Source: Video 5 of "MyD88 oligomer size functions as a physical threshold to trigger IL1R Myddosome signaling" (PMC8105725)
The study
The authors put EL4 cells (a mouse lymphoma T cell line) on a glass-supported lipid bilayer carrying the cytokine IL1β, and use TIRF microscopy, which lights only the cell surface touching the bilayer, to follow Myddosome signaling proteins in live cells. MyD88, an adaptor protein of the IL1 receptor, is tagged with GFP at its own gene by CRISPR/Cas9.

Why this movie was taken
It is a FRAP (fluorescence recovery after photobleaching) experiment on MyD88-GFP puncta in cells that still have IRAK4 and IRAK1, after at least 15 min on the bilayer. Single grey panel, MyD88-GFP only; bright spots are MyD88-GFP puncta. The red box marks the region that is photobleached; spots outside it are not targeted. Images were taken once per second; the methods give 10 s before and 60 s after bleaching, but the printed clock runs 0 to 81 s, so the exact bleach time is unsure. Scale bar 5 µm.

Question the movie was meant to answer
What happens to the MyD88-GFP signal in the boxed region after photobleaching, compared with spots elsewhere in the cell?

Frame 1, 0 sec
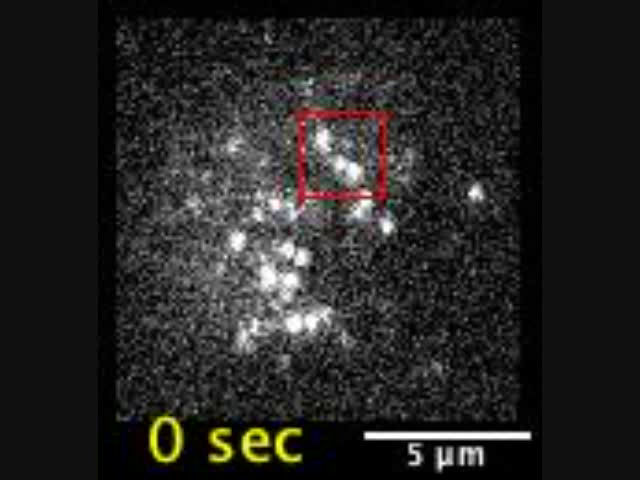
The cell has already responded to IL1β: its MyD88 is gathered into roughly twenty puncta where the plasma membrane presses on the bilayer, as expected after at least 15 minutes of contact. From other work, IL1β joins the IL1 receptor to its co-receptor, and their paired cytosolic TIR domains recruit MyD88. MyD88's death domains then stack into a helical oligomer, onto which IRAK4 and then IRAK1 assemble to form the Myddosome, which drives NF-κB signaling.

Most puncta sit in a loose group below the boxed region, some so close together that they nearly merge. They differ in brightness, probably because they hold different numbers of MyD88 molecules or because several complexes lie within one unresolved spot. The faint haze around them probably includes unassembled MyD88 near the membrane, a possible source of replacement molecules.

Three bright puncta lie inside the box, apparently not yet bleached. Bleaching destroys their GFP fluorescence but should leave the protein in place, so recovery at the same sites would mean that fluorescent MyD88 is joining, by exchange or by net addition. Lasting darkness would suggest that MyD88 is locked into the assembly. Unbleached puncta elsewhere control for imaging fade and loss of contact.

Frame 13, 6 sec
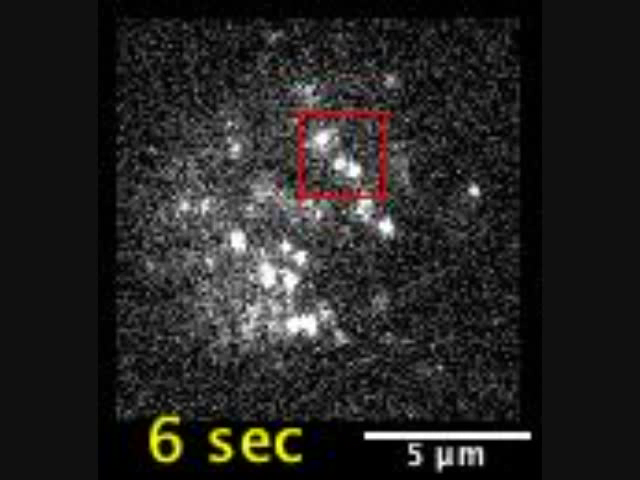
The brightest MyD88 assemblies are stable over these six seconds, and the boxed region has not been bleached yet. All three boxed puncta stay bright and nearly in place, so this is the pre-bleach baseline. The punctum just below the box and the main cluster also persist, with only small jitter. MyD88 diffusing freely would spread over microns in this time, so these molecules are held in large complexes, probably slowed by several bilayer-bound receptors or by the cell cortex. Steady brightness alone cannot tell locked-in MyD88 from MyD88 that exchanges at equal rates, which is why the bleach is needed.

The fainter signals are less steady. Dim spots on the cell's left side flicker between frames, possibly as short-lived small assemblies or membrane moving in and out of the TIRF layer, though noise could also explain them. A punctum at the cluster's lower left changes shape and sinks into the haze at 6 sec; one frame cannot show whether it disassembled or lifted away.

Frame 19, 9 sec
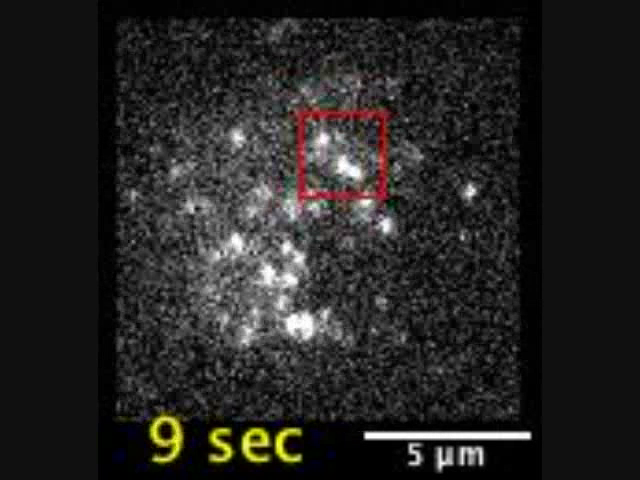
The MyD88 assemblies in the box are still fluorescent at 9 sec, so the cell remains in its pre-bleach state. The upper boxed punctum is dimmer than at 6 sec, but it has not been erased as a bleach would do, and the two below it stay bright. A small loss of MyD88, a slight lift of the membrane or noise could each explain the dimming, so the baseline is not perfectly flat.

Neighbouring assemblies shift slightly: the lower boxed pair and the pair at the bottom of the cluster each become harder to separate. They have probably drifted closer along the membrane, but closeness below the resolution limit does not show fusion.

The lower-left punctum that sank at 6 sec returns at 7–8 sec and then weakens again, which argues against lasting disassembly. A left-side spot likewise nearly vanishes at 8 sec and is back at 9. Such quick returns fit membrane moving in and out of the TIRF layer, or noise, better than repeated Myddosome assembly.

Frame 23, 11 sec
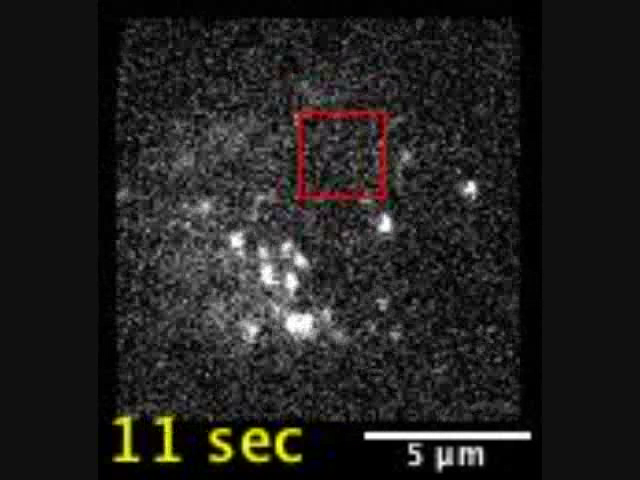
Between 10 and 11 sec the bleach hits: all three boxed MyD88 assemblies lose their GFP signal within one frame, and no punctum is left above background. Three neighbours disassembling or lifting away together, exactly inside the target, is very unlikely, so the MyD88 is probably still there but dark. At 10 sec the lower boxed pair had separated again, so its closeness at 9 sec was not fusion.

The bright punctum just beyond the box's lower corner, the distant one on the right and the main cluster all persist, so the cell is still in contact with the bilayer. However, dimmer puncta touching the lower edge also vanish, and the haze and faint spots to the left weaken. Stray bleaching light probably reached them, perhaps with bleached free MyD88 mixing outward, though membrane movement could contribute. The surviving bright puncta are therefore the better controls, and the local pool of fluorescent replacement MyD88 is probably depleted too. One post-bleach frame says nothing yet about exchange.

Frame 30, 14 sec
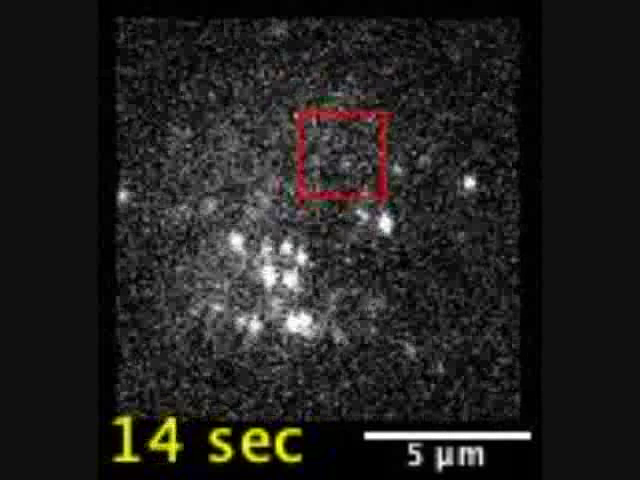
About three seconds after the bleach, the boxed MyD88 assemblies have regained almost no GFP signal. The box shows only faint grain at 13–14 sec, slightly brighter by 14 than at 11, but no punctum like the three lost ones. The small rise is probably unbleached MyD88 moving in beside the membrane. Freely diffusing cytosolic MyD88 should cross a box about 2.5 µm wide within seconds, yet the haze in the box is still well below its level before the bleach. Two limits therefore remain possible: MyD88 in the puncta may swap slowly, if at all, and the supply of fluorescent MyD88 around them may still be depleted.

The unbleached assemblies in the main cluster and below the box stay bright. The distant right punctum dims at 12 sec and returns by 13, as a brief change in TIRF contact or noise would do.

At 14 sec a small punctum appears beside the bright one below the box, near where dim puncta vanished. It could be partial recovery, a new assembly or membrane settling back; one frame cannot tell.

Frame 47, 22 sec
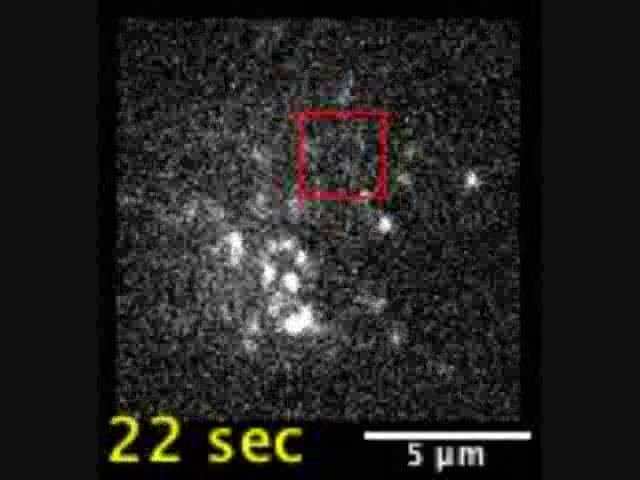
About eleven seconds after the bleach, the boxed MyD88 assemblies still show no recovery: no punctum is rebuilding at any of the three lost sites. The box as a whole is slightly brighter at 14–22 sec than just after the bleach, by about a seventh of the signal it lost, while the haze beside it does not brighten. This small gain is spread over the box, so it is probably unbleached MyD88 refilling the layer near the membrane rather than joining the bleached puncta. Dark puncta in a partly refilled layer argue against exchange within a few seconds and fit MyD88 held firmly in its death-domain stacks, though slower turnover remains possible.

The small punctum beside the bright one below the box fades by 17 sec, reappears weakly at 19, and is not steady afterwards, so it is not convincing recovery.

The unbleached assemblies persist in the main cluster, below the box and on the far right, so general fading or loss of contact cannot explain the dark sites. They still rearrange: the cluster's lower-left punctum stretches at 18–19 sec, becomes compact at 20, and is faint by 22. Local membrane motion probably contributes, since an assembly can move or tilt out of the TIRF layer without losing MyD88.

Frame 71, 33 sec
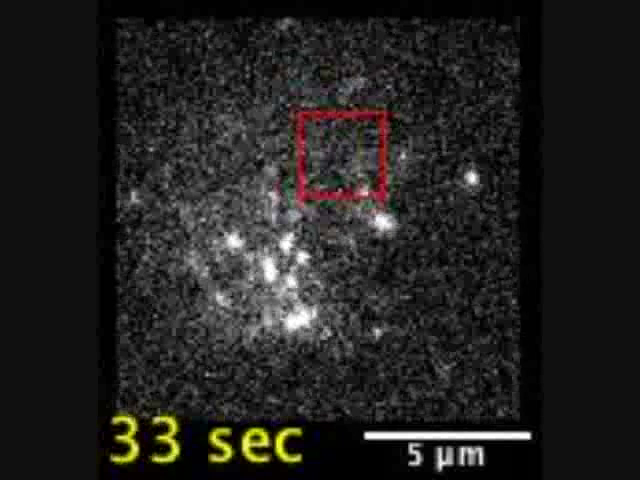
About 22 seconds after the bleach, the boxed MyD88 assemblies still have not recovered, and no bright punctum stands at the lost sites. The diffuse signal across the box is creeping up, to roughly a fifth of what was lost, while the haze beside the box does not rise, so MyD88 keeps returning to the membrane layer there. A weak speck inside its lower corner at 33 sec is worth following, but it is little brighter than the flicker and may be glare from a neighbour. Longer darkness beside a slowly refilling haze strengthens the case that the assemblies exchange little MyD88 on this scale. It also suggests these sites are not adding much new MyD88, which would have brightened them too.

The control assemblies beside the box and far to the right stay bright. In the main cluster, however, one central punctum, bright through 27 sec, weakens over the next several seconds, more steadily than flicker would. It may be losing MyD88 or lifting from the bilayer; bleaching by imaging light is less likely, since its neighbours hold up. The lowest bright spot resolves into two at 27 sec and blurs together again by 29, so it probably contains separate complexes jostling along the membrane.

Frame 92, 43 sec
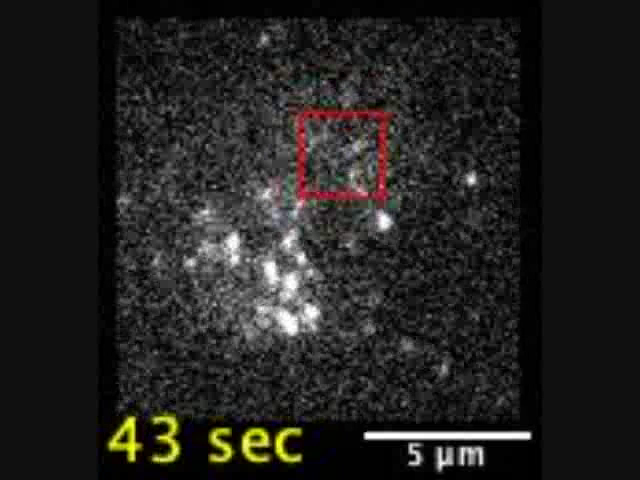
About 32 seconds after the bleach, the MyD88 layer in the box has partly refilled, but the bright assemblies have not. Averaged over the box, about a third of the lost signal is back at 34–43 sec, although the haze just beside it has not brightened. A return this slow is hard to explain by free cytosolic diffusion alone, so some of this MyD88 is probably bound at the membrane or moving as small assemblies.

The recovery is uneven. At 35–37 sec a weak spot stands within about 0.2 µm of where the lowest boxed punctum was lost, reaching at most half its former brightness, and it is gone by 38–39. Fainter signal recurs nearby at 40–43 sec. New MyD88 may be joining there briefly, a small assembly may be passing, or membrane contact may be changing. The other two lost sites stay dark, so their MyD88 has evidently not been replaced.

The control assemblies beside the box and far to the right persist. In the main cluster, a central punctum that was weak at 33 sec is bright from 35 sec onward. If it is the one that faded earlier, lifting and resettling of the membrane explains it better than lost MyD88, although new recruitment is possible. The lowest bright spot opens into two that stay resolved from 38 sec, which supports separate complexes moving along the membrane rather than one fused assembly.

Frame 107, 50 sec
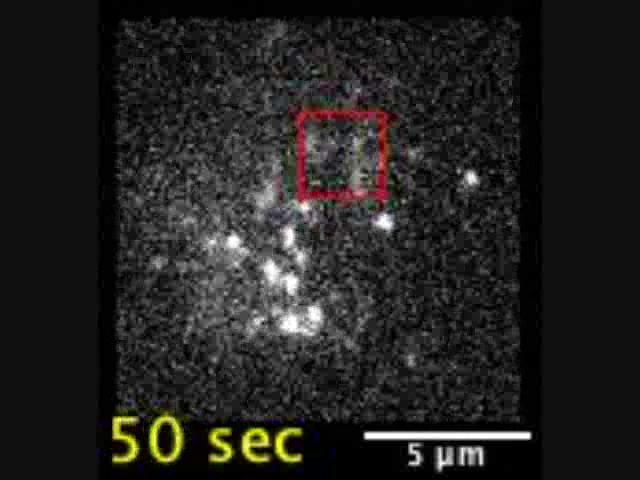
About 39 seconds after the bleach, two of the boxed MyD88 sites stay dark and the third, the lowest, carries only intermittent signal, so most of their bleached molecules have still not been replaced. The diffuse MyD88 in the box has stopped rising: at 44–50 sec it holds at about a third of the lost signal. The membrane layer may have reached a new balance with its partly bleached surroundings, leaving the assemblies as the part that does not refill. Faint spots keep returning to the lower part of the box nearest the bright control punctum, including at 44–45 and 47–50 sec. They come and go within a second or two, as small short-lived assemblies, brief exchange or changing membrane contact would.

Just outside the opposite lower corner, a spot of MyD88 becomes more compact and brighter by 47–50 sec. It may be a small assembly growing, an unbleached one drifting in, or one settling into the TIRF layer; it does not match the boxed puncta.

The controls beside the box and far to the right stay bright. In the left arm of the main cluster, a second punctum stands out at 46–48 sec and fades by 50, probably through changing membrane contact rather than rapid assembly and disassembly.

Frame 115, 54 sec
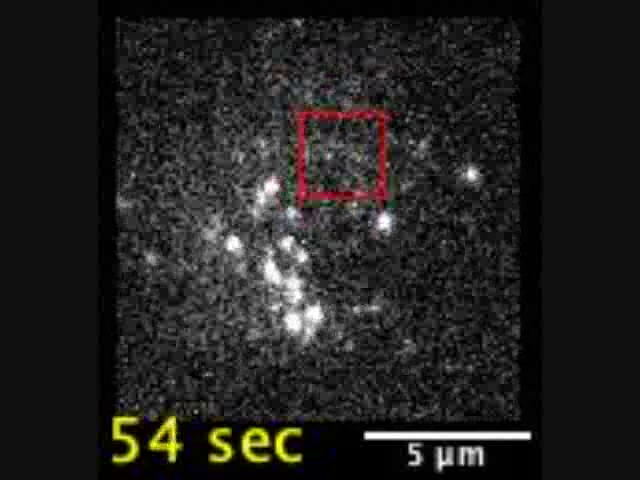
About 43 seconds after the bleach, the boxed MyD88 assemblies are still dark. The diffuse MyD88 in the box holds near the partial level already reached and is no longer accumulating, and faint spots in its lower part at 51–53 sec do not build into a punctum by 54. The layer near the membrane has thus partly refilled without restoring the assemblies, which fits MyD88 that turns over slowly once assembled.

The clearest change is about 1 µm outside the box, beside its lower left corner. Diffuse MyD88 signal there becomes a streak at 52 sec and a bright punctum with a dimmer tail by 54. New Myddosomes could form here, but a pre-formed, unbleached assembly moving or settling into the TIRF layer is likelier, given the streak and the brightness reached in about three seconds. The spot I noted at the box corner at 50 sec fades and is only a weak signal slightly farther out by 54, so it was not steadily growing.

The left-arm punctum stretches at 52–53 sec and is compact again at 54, and the lowest pair stays resolved, so these assemblies shift without dissolving. The two control puncta persist despite a brief dimming of the distant one at 52 sec.

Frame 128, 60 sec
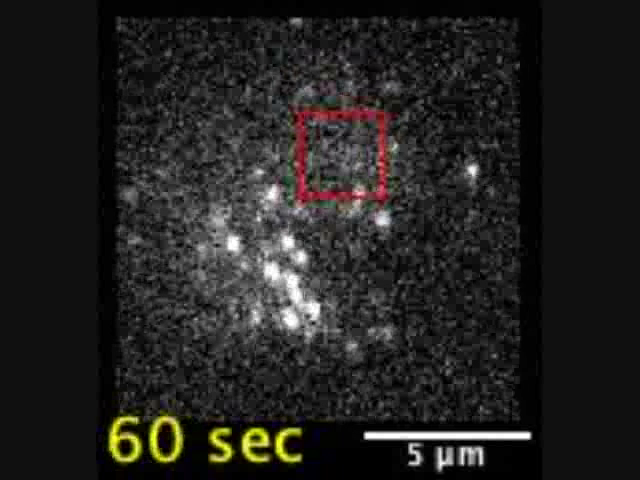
About 49 seconds after the bleach, the boxed MyD88 assemblies have not rebuilt their GFP signal, so most of their MyD88 has still not been replaced. At 55 sec a weak spot flashes close to where the lowest boxed punctum was lost, at no more than about half its former brightness, and it weakens again by 56. MyD88 may bind there briefly, or a small assembly or the membrane may be moving through the TIRF layer. From 57 sec weak signal also recurs on the box's lower edge, near the bright control and where dimmer puncta vanished at the bleach. It could be slight exchange, a small new assembly or an unbleached one drifting in, but it remains far dimmer than the lost puncta.

The assembly that brightened beside the box's lower left corner looks double at 55 and 57–58 sec, elongated at 56, and dimmer and single by 59–60. That favours small complexes moving or tilting in the TIRF layer over a steadily growing Myddosome.

The main cluster's chain and lowest pair persist while shifting slightly, as do both controls, so the cell remains in contact with the bilayer.

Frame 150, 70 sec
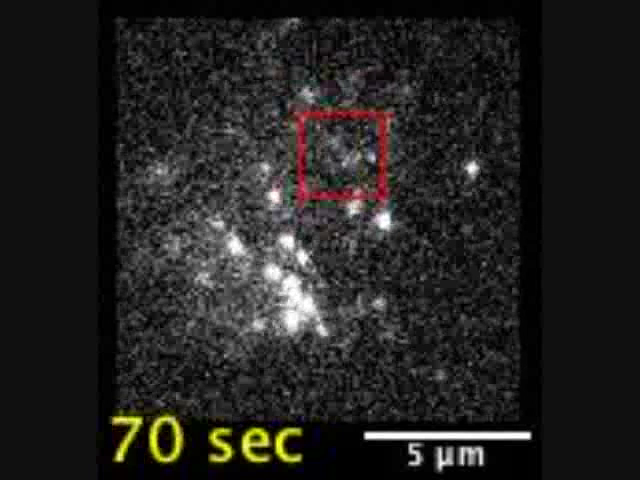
About 59 seconds after the bleach, the boxed MyD88 assemblies still have not recovered, so most of their bleached molecules remain unreplaced after nearly a minute. The diffuse MyD88 in the box stays at the partial level reached earlier. A weak speck lies near the lowest lost site at 64–66 sec and fades again, while patches at 67–68 and 70 sec lie higher in the box. None forms a punctum like those lost, so fluorescent MyD88 visits this part of the membrane without a stable, bright assembly being restored.

The MyD88 spot just below the box's lower edge is clear at 62–63 sec, weak at 65–68, and a distinct punctum at 69–70. It stays close to where dim puncta were lost at the bleach. These swings favour a small assembly moving in and out of the TIRF layer over gradual exchange, although new assembly remains possible.

In the main cluster, the lowest puncta crowd together again, and a small one appears at their lower end at 65 sec, then at the tip of a thin tail at 70, probably a complex shifting along the membrane. Both controls stay bright, so lost contact cannot explain the dark sites.

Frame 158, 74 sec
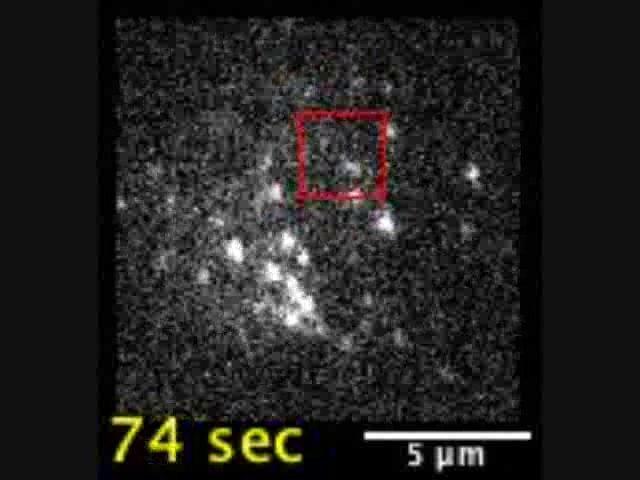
About 63 seconds after the bleach, fluorescent MyD88 is gathering at the site of the lowest boxed punctum, while the other two sites stay dark. Signal there rises at 71 sec, holds through 72–73 and forms a small speck at 74, reaching roughly half of the lost punctum's brightness. This run is longer than the earlier flickers at the same place, so MyD88 is probably collecting there. It may be joining the bleached assembly, forming a new one, or arriving as a small assembly settling against the bilayer. Most of the bleached molecules in the box remain unreplaced.

The MyD88 spot just below the box, distinct at 70 sec, weakens and flickers through 74 but keeps its place. A separate faint patch inside the edge at 72 sec does not show that it moved into the box. Changing membrane contact could account for its brightness.

The assembly beside the lower left corner dims at 71 sec and returns by 73, again like changing membrane contact, and a small MyD88 spot shows by the box's upper right corner at 74. In the main cluster, the punctum at the tail's tip fades by 72 while the larger assemblies persist. Both controls remain visible, though the distant one is somewhat dimmer at 73–74.

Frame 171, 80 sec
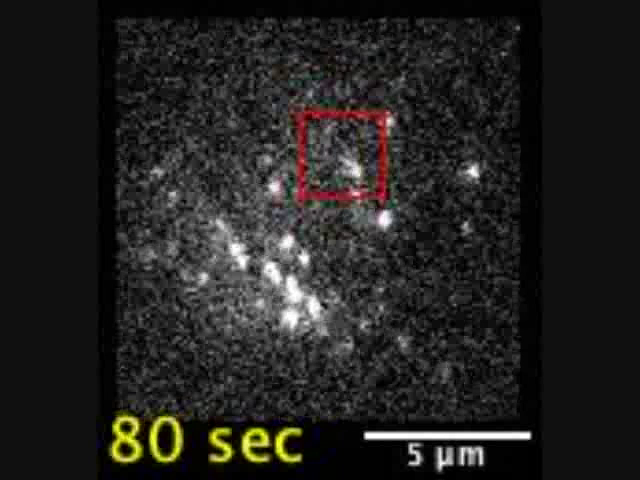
About 69 seconds after the bleach, one of the three boxed sites is bright again: a compact MyD88 punctum lies within about 0.1 µm of where the lowest one was lost. It sharpens from the weak speck at 74 sec by 75, holds its place through 79, and is somewhat drawn out by 80. On the display it reaches about four fifths of the lost punctum's brightness, probably an upper limit because the puncta were saturated before the bleach. The other two sites have not regained puncta, although haze persists in the box.

Most of the gain came within about five seconds, after weaker signal had come and gone at this site. That pace favours an unbleached assembly docking or settling over slow exchange alone. Yet its position argues against a chance arrival: the bleached complex, or the receptors holding it, may have captured new MyD88 or merged with another assembly. In other work, Myddosomes on such bilayers move and coalesce [PMC10561168]. The spot just below the box's lower edge is still separate at 75–76 sec, so that spot did not become this punctum.

Both controls persist. The main cluster's nearly continuous chain at 75 sec separates into distinct puncta by 78–80, so its complexes rearrange without dissolving.

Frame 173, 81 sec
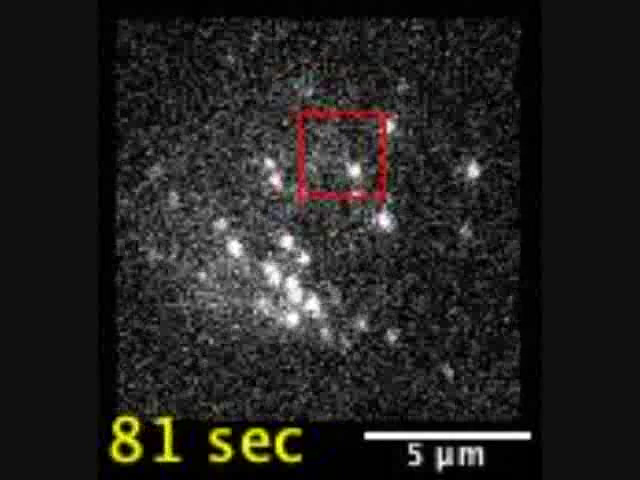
About 70 seconds after the bleach, two of the three boxed MyD88 sites are still dark, while the lowest holds a compact punctum. That punctum has hardly moved, so its drawn-out shape at 80 sec was a brief shift or tilt in the TIRF layer, not disassembly. Staying at the old position for about six seconds makes it more likely that MyD88 has been added at, or has docked onto, the bleached assembly than that a complex is merely passing. The movie cannot separate these from a new assembly at the same receptors.

Outside the box, MyD88 assemblies keep rearranging within a second: two distinct puncta lie beside the lower left corner, and the left-arm pair looks like one spot, through overlap or lost contact with one member. Both controls and the main cluster persist.

Overall, at two of three sites the bleached MyD88 was not visibly replaced within about a minute, even though part of the diffuse MyD88 around them returned. This fits molecules held stably in assemblies. The cell has IRAK4 and IRAK1, but MyD88-GFP does not show which puncta contain them, and testing whether those kinases cause the stability would need cells lacking them.

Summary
IL1β on the bilayer engages IL1 receptors, whose paired TIR domains recruit MyD88. In other work, MyD88 death domains stack and recruit IRAK4 and then IRAK1, forming the Myddosome that drives NF-κB signaling. This cell had already responded at 0 sec, with roughly twenty MyD88 puncta against the bilayer. Three bright ones in the box stayed visible through 10 sec, despite small brightness changes.

Between 10 and 11 sec the bleach erased all three, and dimmer puncta at the box's lower edge also vanished. The MyD88 itself probably remained, but dark. Two things then happened at different rates. Diffuse MyD88 signal crept back over about 16 seconds and levelled off near 40 sec, with about a third of the box's lost signal returned; the haze beside the box did not rise. The puncta mostly stayed dark: two sites never recovered, and the lowest showed only brief weak signals, as at 35–37 and 55 sec. From 71 sec signal held at that site, and a compact punctum stood there from 75 to 81 sec. Unbleached assemblies persisted in the main cluster, beside the box and far to the right, while shifting and separating. MyD88 therefore appears firmly held in most assemblies, which are themselves still mobile, although their brightness also varied with probable changes in membrane contact.

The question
The boxed MyD88-GFP signal disappears at the bleach. About a third returns by 40 sec, mainly as diffuse signal and faint, unsteady spots, while two of the three puncta do not recover within about 70 seconds and bright unbleached puncta remain. Compare 0 or 10 sec with 11, 14, 43 and 70 sec. The persistent controls rule out general fading or loss of contact.

It answers only partly whether MyD88 exchanges. At 75–81 sec the lowest site is bright again, which could be partial replacement, new assembly or an unbleached assembly docking there. This is one cell with three bleached puncta; the puncta were saturated on the display before the bleach, so recovered fractions are rough. The local fluorescent pool was also depleted, and nothing here tests whether IRAK4 or IRAK1 causes the stability.

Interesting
1. The late boxed punctum lies within about 0.1 µm of where the lowest one was lost. The spot below the box is still separate at 75–76 sec, so it did not travel in. The bleached complex or its receptors may have captured new MyD88 or another assembly; the fast gain over about five seconds favours an assembly. My confidence is moderate about the place and low about the mechanism. A photoconvertible MyD88 tag would separate old from incoming molecules.

2. The main cluster's lower puncta, spread in a row at 0 sec, lie along a slanting chain by 70–81 sec. I am confident they rearrange, but actin-driven transport is a guess. Imaging actin alongside MyD88, with and without latrunculin or a myosin inhibitor, would test it.

3. A small punctum by the box's upper right corner first shows faintly around 69–74 sec and is clear at 79–81 sec. It could be a new Myddosome, so assembly might continue after 15 minutes. Dim spots beyond the cluster's lower end come and go from about 24 sec, so those at 81 sec are weaker evidence. My confidence is low, because drift or membrane settling could explain them all. A membrane dye and labelled IL1β, imaged longer, would help.

